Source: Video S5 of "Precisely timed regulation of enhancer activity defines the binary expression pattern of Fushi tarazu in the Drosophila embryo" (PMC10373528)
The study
The authors use live confocal imaging of early Drosophila melanogaster embryos to ask how two enhancers of the gene fushi tarazu (ftz), called zebra and autoregulatory, are coordinated in time as cells take on high or low Ftz levels.

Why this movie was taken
It follows the zebra enhancer on its own. A single-copy reporter transgene has this enhancer driving the ftz transcription unit with 24 MS2 stem loops in its 5' intron. Maternal MCP-mCherry-NLS fills the nuclei (blue) and binds the MS2 loops, so sites of active transcription appear as dots (accentuated in yellow). The embryos also carry GFP-labelled Ftz protein, but only the mCherry signal is displayed. Single panel, maximum-intensity projection, embryo flattened under a coverslip. The printed clock is in minutes relative to the onset of gastrulation (0 min); it runs from -42 to 8 min over 94 frames. Nuclei can move around and after gastrulation. Scale bar 20 µm.

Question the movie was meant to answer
Where and when is the isolated zebra enhancer transcriptionally active, and does its spatial pattern change over time?

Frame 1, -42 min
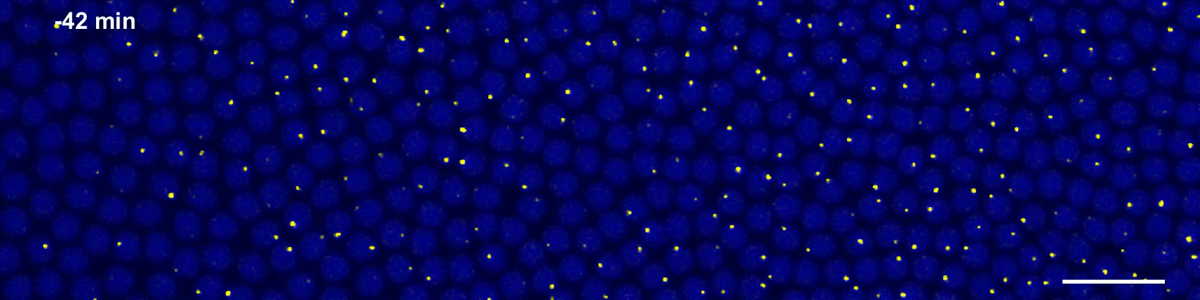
The embryo is a syncytial blastoderm, probably in nuclear cycle 14: one layer of nuclei beneath the surface, with membranes expected to enclose them before gastrulation. Over this period the pair-rule gene *ftz* resolves into seven stripes. In other work the zebra enhancer contains short activating and repressing regions, including a part that Caudal binds to drive broad expression across the stripe 4–7 domain, while the upstream autoregulatory enhancer is activated by Ftz and Ftz-F1 and maintains the stripes (PMC8527495). Here zebra drives the reporter alone, so the movie asks how long it works without its partner and where. As polymerases transcribe the MS2 loops, MCP gathers on the nascent RNA, making a dot whose brightness reports ongoing transcription rather than accumulated mRNA or protein.

At -42 min, zebra is already active but has not drawn clear stripes. Active nuclei are scattered across most of the field, denser toward one end and sparse toward the other, probably because regional inputs differ along the body axis. In the close-up from the sparse end, most nuclei are silent and the active ones each carry a single dot, as expected for one reporter copy. Bright and faint dots in nearby nuclei mean unequal polymerase loading, probably from unsynchronised bursts. The round, evenly spaced interphase nuclei indicate that mitosis is over.

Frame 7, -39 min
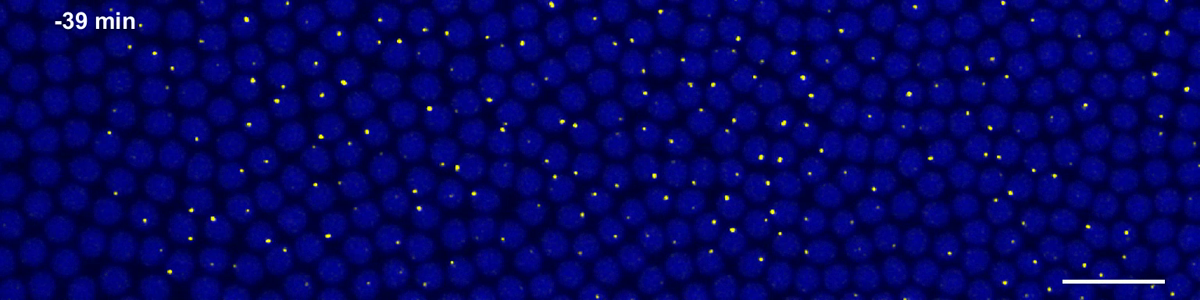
Zebra is firing in bursts, and its early, broad activity is beginning to thin out in part of the field. In the close-up, one nucleus goes from silent to bright and back to faint within these three minutes. Two others lose strong dots, and a fourth almost goes dark before relighting. Neighbours do this out of step, which supports the earlier reading of unsynchronised bursts. Each dot probably fades as initiation pauses and the polymerases already on this short gene finish, or as the MS2-bearing intron is spliced out.

At the end that was densest, active nuclei fall by roughly a third, while the middle of the field stays about as busy as before, so the earlier end-to-end gradient has weakened. Because the loss is regional, it is more than random blinking. Rising regional repression, or falling activator input, may be lowering burst frequency there, but the movie cannot distinguish them. Hairy is a less likely candidate at this stage, because in other work it maintains *ftz* stripes after they form rather than establishing them (PMC8527495). Clear stripes have not yet formed, and the nuclei keep their spacing.

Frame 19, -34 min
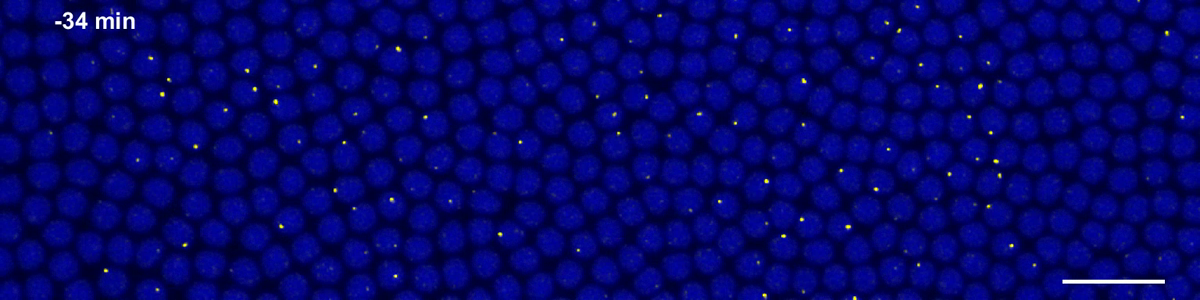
Zebra activity is now falling across the whole field, including the middle that had stayed busy. Active nuclei stay plentiful until about -36 min, then drop steeply in the next two minutes. Nuclei remain evenly filled with MCP and in focus, so this is probably a real loss of transcription.

Yet zebra has not simply shut off. In the close-up, one silent nucleus lights up, stays bright for about two minutes and then fades, while others nearby are only now brightening. A few surviving bursts are still strong, but the typical dot has also dimmed by about a quarter since -39 min, alongside a loss of about 40% of the active nuclei. So fewer nuclei are transcribing at once, and those that are carry fewer polymerases. Falling activator input or rising repression could each do this. The fading nucleus's spot looks double at times, perhaps replicated sister chromatids transcribing side by side.

The remaining active nuclei are uneven: one loose band crosses the field toward the formerly dense end, with few beyond it. This may be an emerging stripe, but with so few spots bursting noise could mimic it.

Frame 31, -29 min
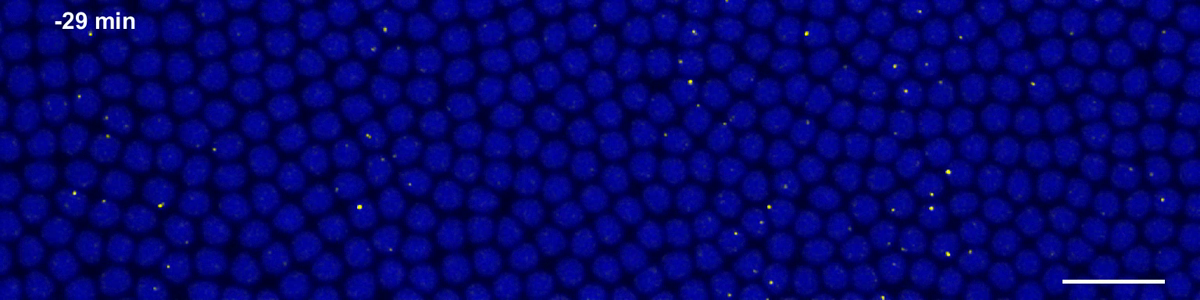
Zebra keeps losing activity, and what remains is resolving into stripes. Taken together, the bursts of these minutes fall into four broad concentrations along the body axis: two toward the formerly dense end, about 36 µm apart, and two in the opposite half. Between them, nuclei are nearly silent, most clearly in a stretch near mid-field where almost none fires. No single moment shows this well, because each concentration holds only a few active nuclei at once. The persistence of the same positions weakens the pure-noise explanation and favours stripe formation by locally differing activation or repression, which the movie cannot separate.

In the close-up, a cluster of nuclei fires strongly at about -33 min, then is almost silent by -30 min, so even locally active groups are not holding a steady output. The shutdown is not permanent: one nucleus that was bright and then dark for about a minute or two relights as a faint double spot by -29 min, as expected if initiation resumes on a still-competent locus. Many remaining spots are now dim, so polymerase loading keeps dropping along with burst frequency, though a few bright nuclei persist. Without the autoregulatory enhancer, this reporter lacks Ftz feedback through that element.

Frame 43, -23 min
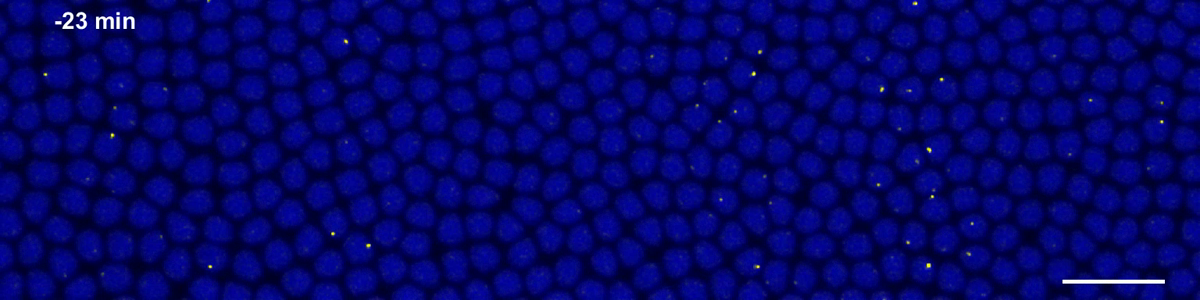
Zebra has settled into low, localised bursting instead of switching off completely. The band toward the formerly dense end tightens into a narrow file of active nuclei from about -26 min, with a second, looser band roughly 35 µm toward mid-field. That spacing is close to the pair-rule repeat, strengthening the case for real stripes. The other half of the field holds two weaker files at steady positions, one near the outer edge and one closer to mid-field. The gap between the two pairs is about twice the repeat and is almost silent, so the series still lacks one stripe there.

In the close-up, which straddles the narrower band's edge, one nucleus in the band is bright, goes dark, fires again at -26 min and again by -23 min. Its neighbour stays bright for about two minutes, then goes dark and relights only weakly. Farther outside the band, bursts are mostly brief. The bands are therefore maintained by different nuclei taking turns, and positional inputs probably set how often each one fires. Falling activator input would explain the low overall output, with local repression sparing the bands.

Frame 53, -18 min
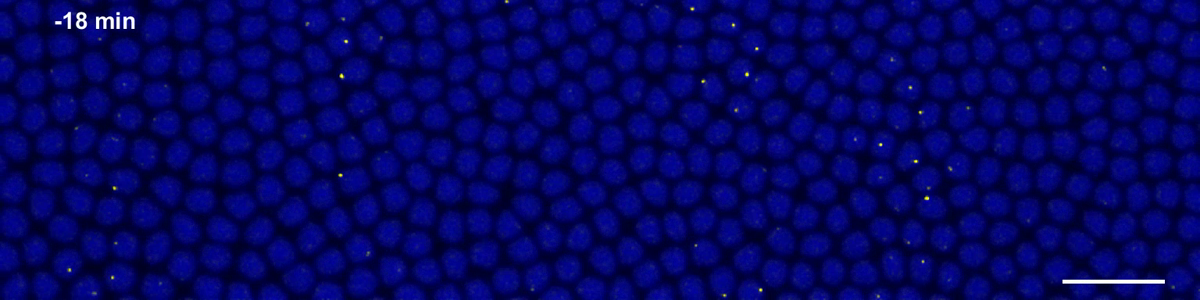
Zebra's total output is no longer falling steeply. Its low-level bursting now lies in recognisable stripes. The two bands toward the formerly dense end persist about 36 µm apart, and the two weaker files in the other half recur in place. The wide gap between the two pairs is about twice the pair-rule spacing, as if one stripe were missing or too weak to hold there. Between -21 and -19 min two nuclei in that gap do fire strongly, each for about a minute or two, while the rest stay faint or silent. Zebra can therefore be activated there, but probably gets too little activation, or too much repression, to keep a stripe going.

In the close-up, on the outermost file opposite the formerly dense end, one nucleus is bright at -23 min, rises and falls for several minutes, fires again at -19 and fades to a faint double spot by -18. A neighbour lights for about a minute and dims as the nucleus beside it peaks. The loci therefore remain competent, and persistent positional inputs probably bias where these brief bursts start, without sustaining them.

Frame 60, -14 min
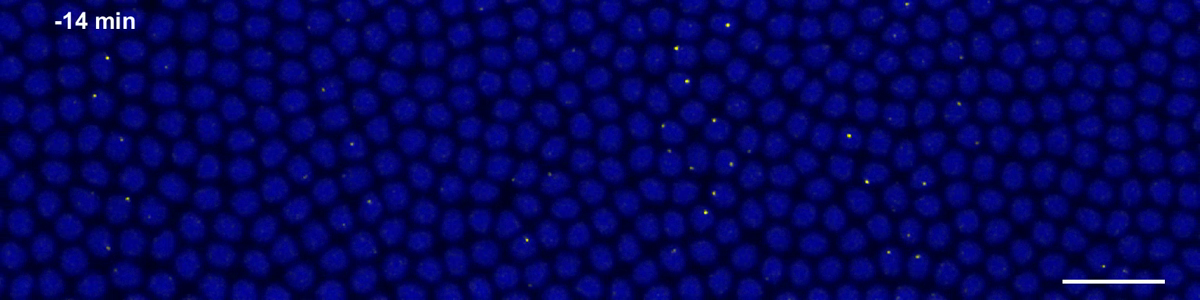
Zebra is holding its striped, low-output bursting, and the pattern is becoming more complete. The four files of active nuclei persist. Since about -17 min, several nuclei also fire within the wide central gap, roughly one pair-rule spacing from the next file toward the formerly dense end, and one of them is a nucleus that already fired there at about -19. This supports the idea that a stripe there was weak, not absent, though so few nuclei leave it tentative. Activation may be rising there, or repression easing.

In the close-up, on the outermost file opposite the formerly dense end, one nucleus is bright at -18, goes dark, fires again at -16 and is silent by -15. The nucleus just below peaks alongside it, dips for under a minute, then regains a strong dot that lasts to -14. Others go through similar on-off cycles out of step. Repeated firing by the same nuclei suggests that positional inputs keep these loci permissive, while the pauses show that zebra alone does not hold transcription steadily on. Which file looks strongest also shifts from frame to frame, probably from burst noise among so few active nuclei.

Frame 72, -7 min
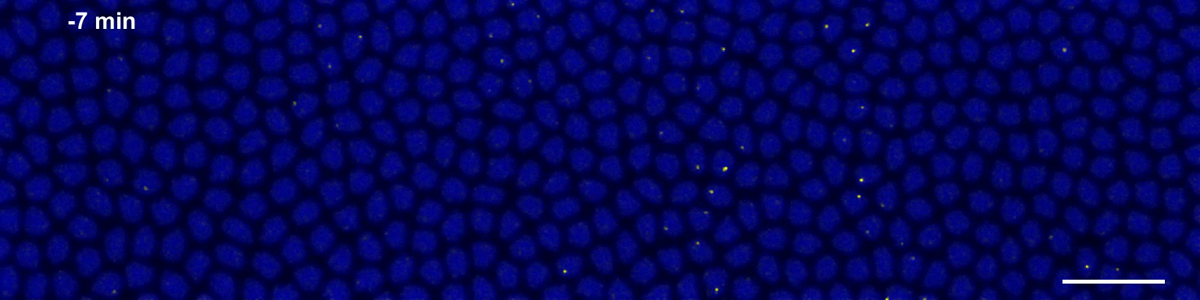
Zebra is still bursting in stripes, and the pattern is filling in while total output falls by about a quarter. The two files nearest the formerly dense end remain the most reliable. Beyond them, a few nuclei fire repeatedly at roughly one more pair-rule spacing, a tentative sixth file. The position in the central gap also keeps lighting, with several faint spots by -7 min, strengthening the case for a real but weak stripe.

The stripes are also moving relative to the nuclei. Since -14 min, most files have crept about 2–5 µm away from the formerly dense end, as nuclei on that flank fall silent and nuclei on the opposite flank start firing. Positional inputs are therefore probably shifting, as in *eve*, whose stripes advance by exchanging bursting nuclei (PMC7864633). The nuclei themselves drift about 3 µm inward from both ends of the field, so the tissue is slowly narrowing along the body axis; the movie does not report why.

In the close-up, on the outermost file opposite the formerly dense end, one nucleus is bright at -14, mostly faint until about -11, flares at -10 to -9 and is dark by -8. Another peaks at -13, goes silent, then fires again at -9. Without the autoregulatory enhancer, the reporter keeps its stripes but not steady transcription.

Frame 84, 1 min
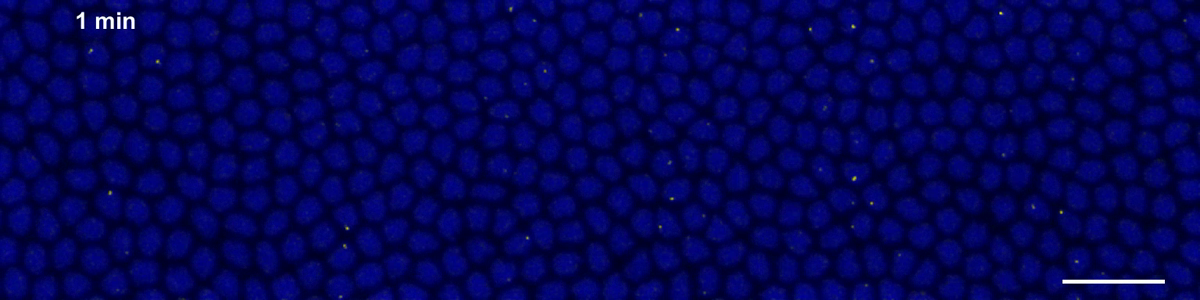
Zebra carries its weak, striped bursting right up to the onset of gastrulation, so the start of morphogenesis does not switch it off at once. Sparse active nuclei keep recurring in six loose files, most of them 33–38 µm apart, with the outermost pair opposite the formerly dense end spaced somewhat wider. The former central gap is now a real stripe: different nuclei fire there across these minutes, some brightly, and together they out-produce every file except the reliable pair. Positional information therefore still reaches zebra, but each stripe holds few active nuclei at any moment, so output per stripe stays low. Since about -20 min nearly every file has moved one nucleus-width relative to the nuclei, away from the formerly dense end, and has narrowed, so different nuclei now carry the same stripe.

In the close-up, at the tentative sixth file, one nucleus bright at -7 is nearly silent by -5. Another lights briefly at -3, a third fires from -1 to 0 and is dark by 1 min, and two neighbours then brighten. Most nuclei beyond the file stay silent. Such brief turns by separate nuclei fit low burst frequency with spatial bias. The nuclei keep drifting inward along the body axis, by another 1–2 µm at each end, and just after 0 min begin to move together across it.

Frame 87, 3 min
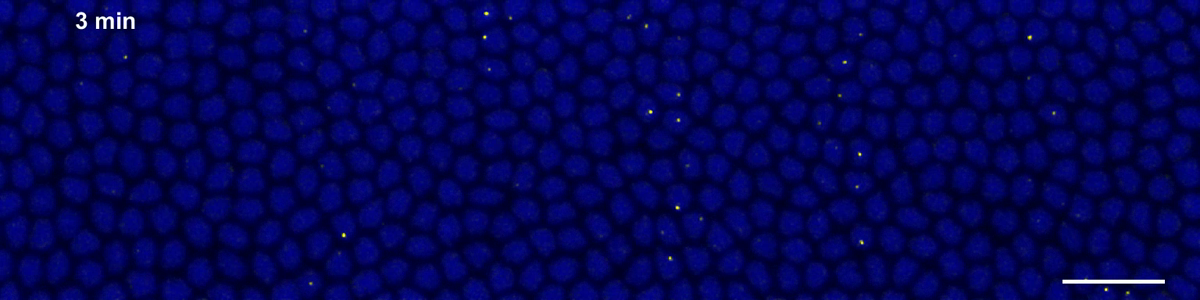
Zebra's transcription goes on past the onset of gastrulation, in the same stripes, with activity shifting between them. Within the former central gap, two silent nuclei one above the other switch on together by about 2 min and are brighter at 3 min, with a weaker third nearby, so that stripe still recruits new nuclei. The two most reliable files each hold several bright nuclei in a narrow row, so zebra probably still reads sharp positional limits, even without the autoregulatory enhancer.

The outermost file opposite the formerly dense end runs low. In the close-up there, a bright nucleus fades within about half a minute and is then nearly silent; two neighbours fire only weakly and are dark by 3 min. In the next file inward, by contrast, one nucleus flares brightly by 3 min. With so few loci, this fits an ordinary lull, and permanent shutdown cannot be inferred.

The tissue has started to move. All nuclei shift together by about 1–2 µm across the body axis, while those at the field's two ends also separate by about 1.5 µm, reversing their earlier inward drift. This is probably the first effect of gastrulation on these cells.

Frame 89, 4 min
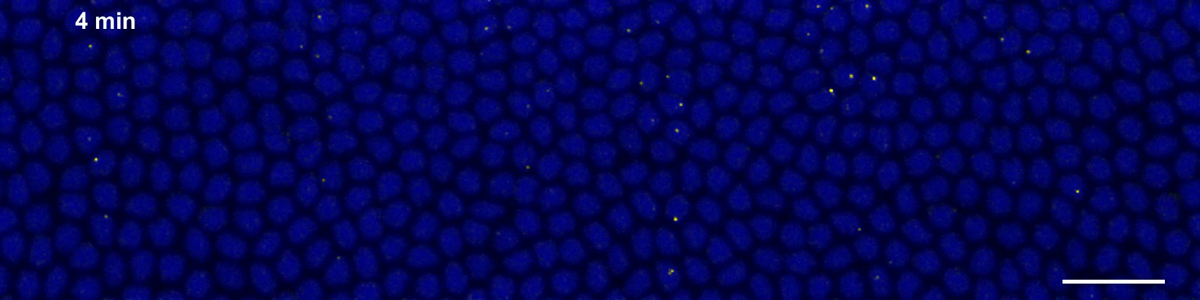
Zebra keeps firing in stripes while the tissue beneath the pattern moves faster. Across the field, nuclei shift together by about 2.5–3 µm, roughly perpendicular to the body axis, with those at the formerly dense end moving slightly more and also outward. This probably reflects gastrulation: in other work, lateral cells are drawn toward the ventral midline as a coherent cohort that keeps its arrangement (PMC4846315). Embryo slippage under the coverslip could look similar. Tracked spots travel with their nuclei, so the shift itself is not a change in expression.

Within this flow, bursts still change hands. In the former central gap, the two nuclei that had lit together go dim one after the other. In the file nearest the formerly dense end of the reliable pair, two nuclei that were nearly silent at 3 min join a bright neighbour, making a tight group of three. In the close-up, beside the tentative sixth file, a silent nucleus becomes faint and then bright within about a minute, as its neighbours fade. These loci therefore remain competent to initiate transcription while the tissue moves, though output stays low.

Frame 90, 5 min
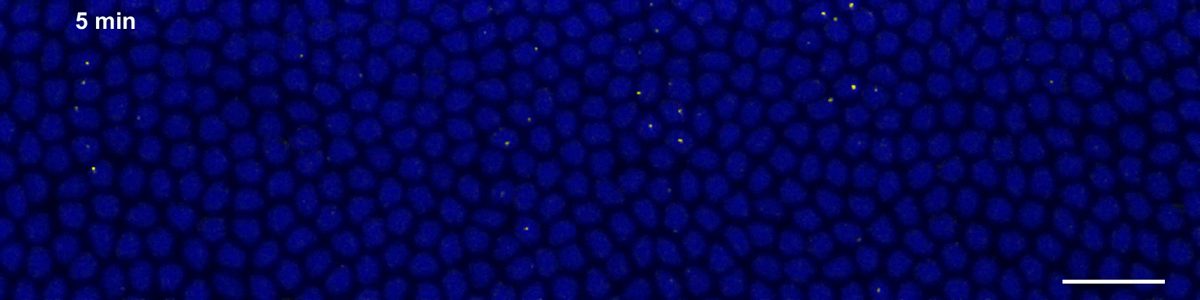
The tissue keeps moving, and faster, while zebra continues its brief, striped bursts. Nuclei shift almost another 2 µm in the same direction in a single half-minute or so, nearly equally across the field, and in the close-up they keep the same neighbours. This is bulk displacement without visible cell intercalation, as expected if a coherent lateral sheet is being drawn toward the ventral furrow. Slippage of the embryo is still possible, but an even, accelerating start at gastrulation onset makes it less likely.

Within the reliable pair of files, the one nearer mid-field loses its bright spot in one half, while nuclei farther along it light or brighten. In the other, one of three neighbouring nuclei brightens as the other two fade. The tentative sixth file has gone nearly dark, probably another lull.

In the close-up, on the outermost file opposite the formerly dense end, one nucleus stays bright beside a weaker second spot, perhaps its sister chromatid, while another falls silent. Neighbours sharing similar positional inputs thus still differ, as expected if each locus fires independently.

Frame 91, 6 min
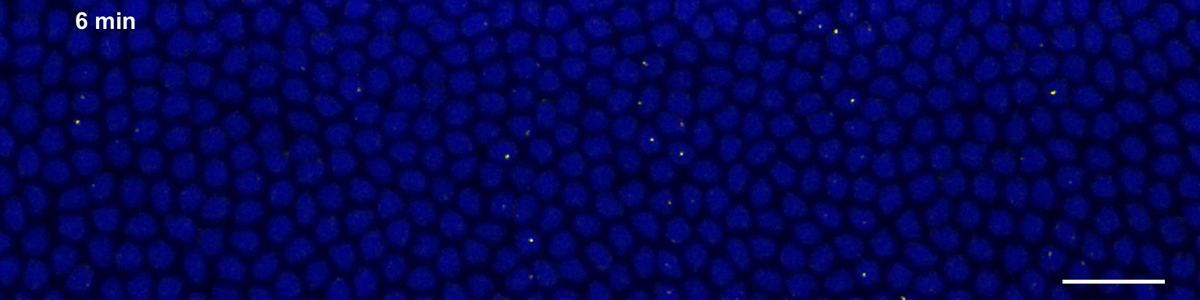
Zebra keeps initiating transcription at low frequency in the same stripes six minutes into gastrulation, with different nuclei carrying the activity. The tentative sixth file, nearly dark at 5 min, recovers: one faint nucleus becomes bright and a few others show weak spots. This supports the earlier reading of a lull rather than shutdown. In the former central gap, two nuclei strengthen. In the reliable file nearest the formerly dense end, most of the bright nuclei at one edge of the field dim while others light at the opposite edge.

In the close-up, on the outermost file, the nucleus with the bright double spot drops to one weak spot and its dim neighbour goes silent. A third nucleus nearby, only faint before, is now the brightest. Neighbours thus trade activity without any visible coordination, and stripe position outlasts individual bursts.

The nuclei move another 2.5 µm or so together, more than in the last interval, and keep their neighbours. That steady gain in speed fits a lateral sheet being pulled by gastrulation better than passive slippage.

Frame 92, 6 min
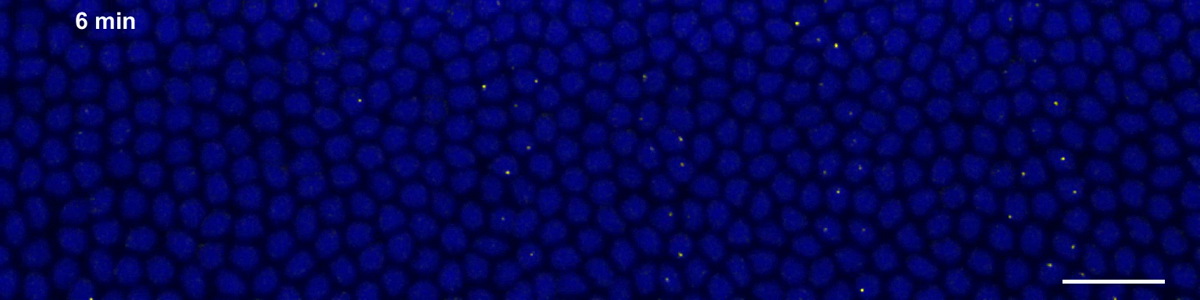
Zebra's low-frequency bursting moves to other nuclei within about half a minute, while the stripe positions hold. On the outermost file opposite the formerly dense end, the nucleus that had just become brightest collapses to a faint spot, and the weaker spots around it dim too. All of these nuclei remain visible, so transcription has probably paused. The loss may be this fast because the MS2 loops lie in a 5' intron, where splicing could shed the signal soon after initiation stops; in other work, the speed of co-transcriptional splicing in this embryo differs between transcripts (PMC8906543), and this movie does not measure it. The simultaneous dimming of so few spots could be chance.

Meanwhile the tentative sixth file gains several spots, two or three fairly bright, making it one of the busiest and strengthening the case that it is a real stripe. In the former central gap, one of the two bright nuclei weakens, the other holds, and another fires. Zebra therefore still responds to position this late, without sustained output.

The nuclei move another 2.5–3 µm in the same direction and keep their neighbours, still as one sheet.

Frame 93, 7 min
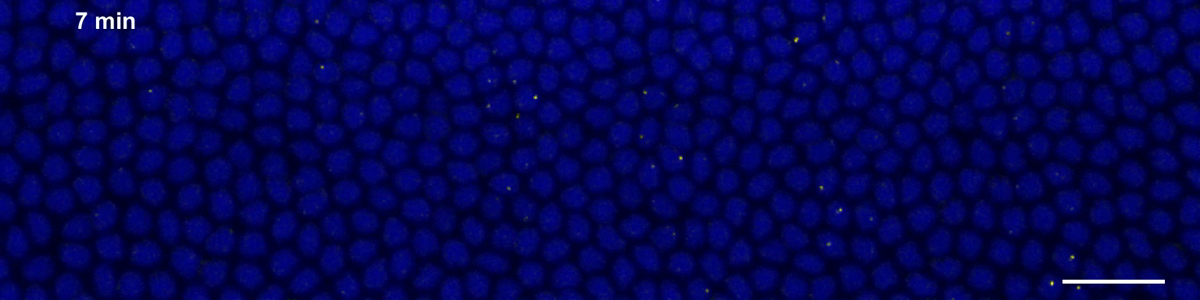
Zebra is still restarting transcription in individual nuclei seven minutes into gastrulation, but total output drops to its lowest yet. On the outermost file opposite the formerly dense end, a nucleus with only a trace of signal becomes the brightest in the close-up, while two or three neighbours fade to near background and others stay weak. The dimming in the last interval was therefore a lull there, not shutdown.

The tentative sixth file reverses: most spots along its middle fade, leaving its brighter ones at one edge of the field. Its recent busy spell was probably chance overlap of bursts. In the former central gap, bright nuclei dim as two close by strengthen, so that stripe again outlasts its individual bursts. In the reliable pair, some spots persist while others are lost or replaced.

The nuclei move about 3–3.5 µm together, faster than before, and keep their neighbours. No intercalation is evident, so these cells are still being carried as a sheet, probably by the pull of gastrulation.

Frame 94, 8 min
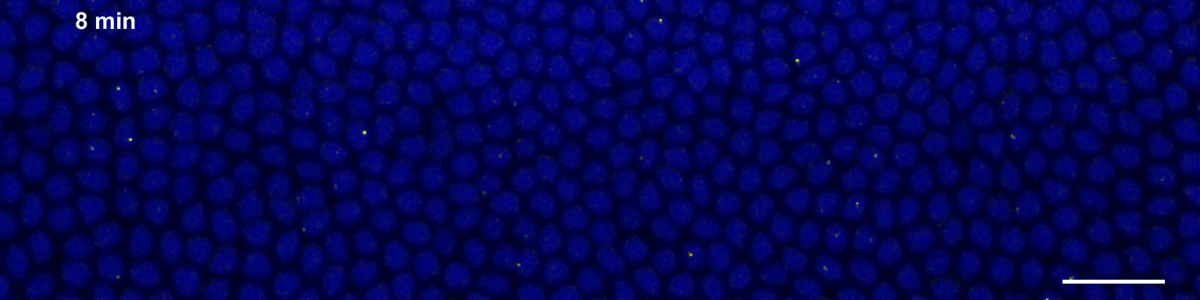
Zebra is still able to start transcription at the end of the movie, eight minutes into gastrulation, but only in brief turns. On the outermost file opposite the formerly dense end, two adjacent nuclei that were silent or nearly so become the brightest there, and three others gain weaker spots. The nucleus that had led fades to a trace. Signal this bright within a minute probably means several polymerases starting close together on each locus.

Elsewhere, the former central gap loses its bright spots, and in the next file toward the formerly dense end, activity drops mid-file and appears near the field's edges. One nucleus in the file beyond stays bright as it moves.

Across the movie, zebra thus goes from broad early firing, through a steep decline, to weak, narrowing stripes that outlast individual bursts and shift across the nuclei by about one cell. Position probably still biases initiation, while steadier output may need the autoregulatory enhancer, which this movie does not test.

The nuclei travel another 4 µm or so together, keeping their neighbours. Their movement since 0 min has accelerated smoothly to a total of almost 20 µm, as expected of lateral tissue drawn into gastrulation.

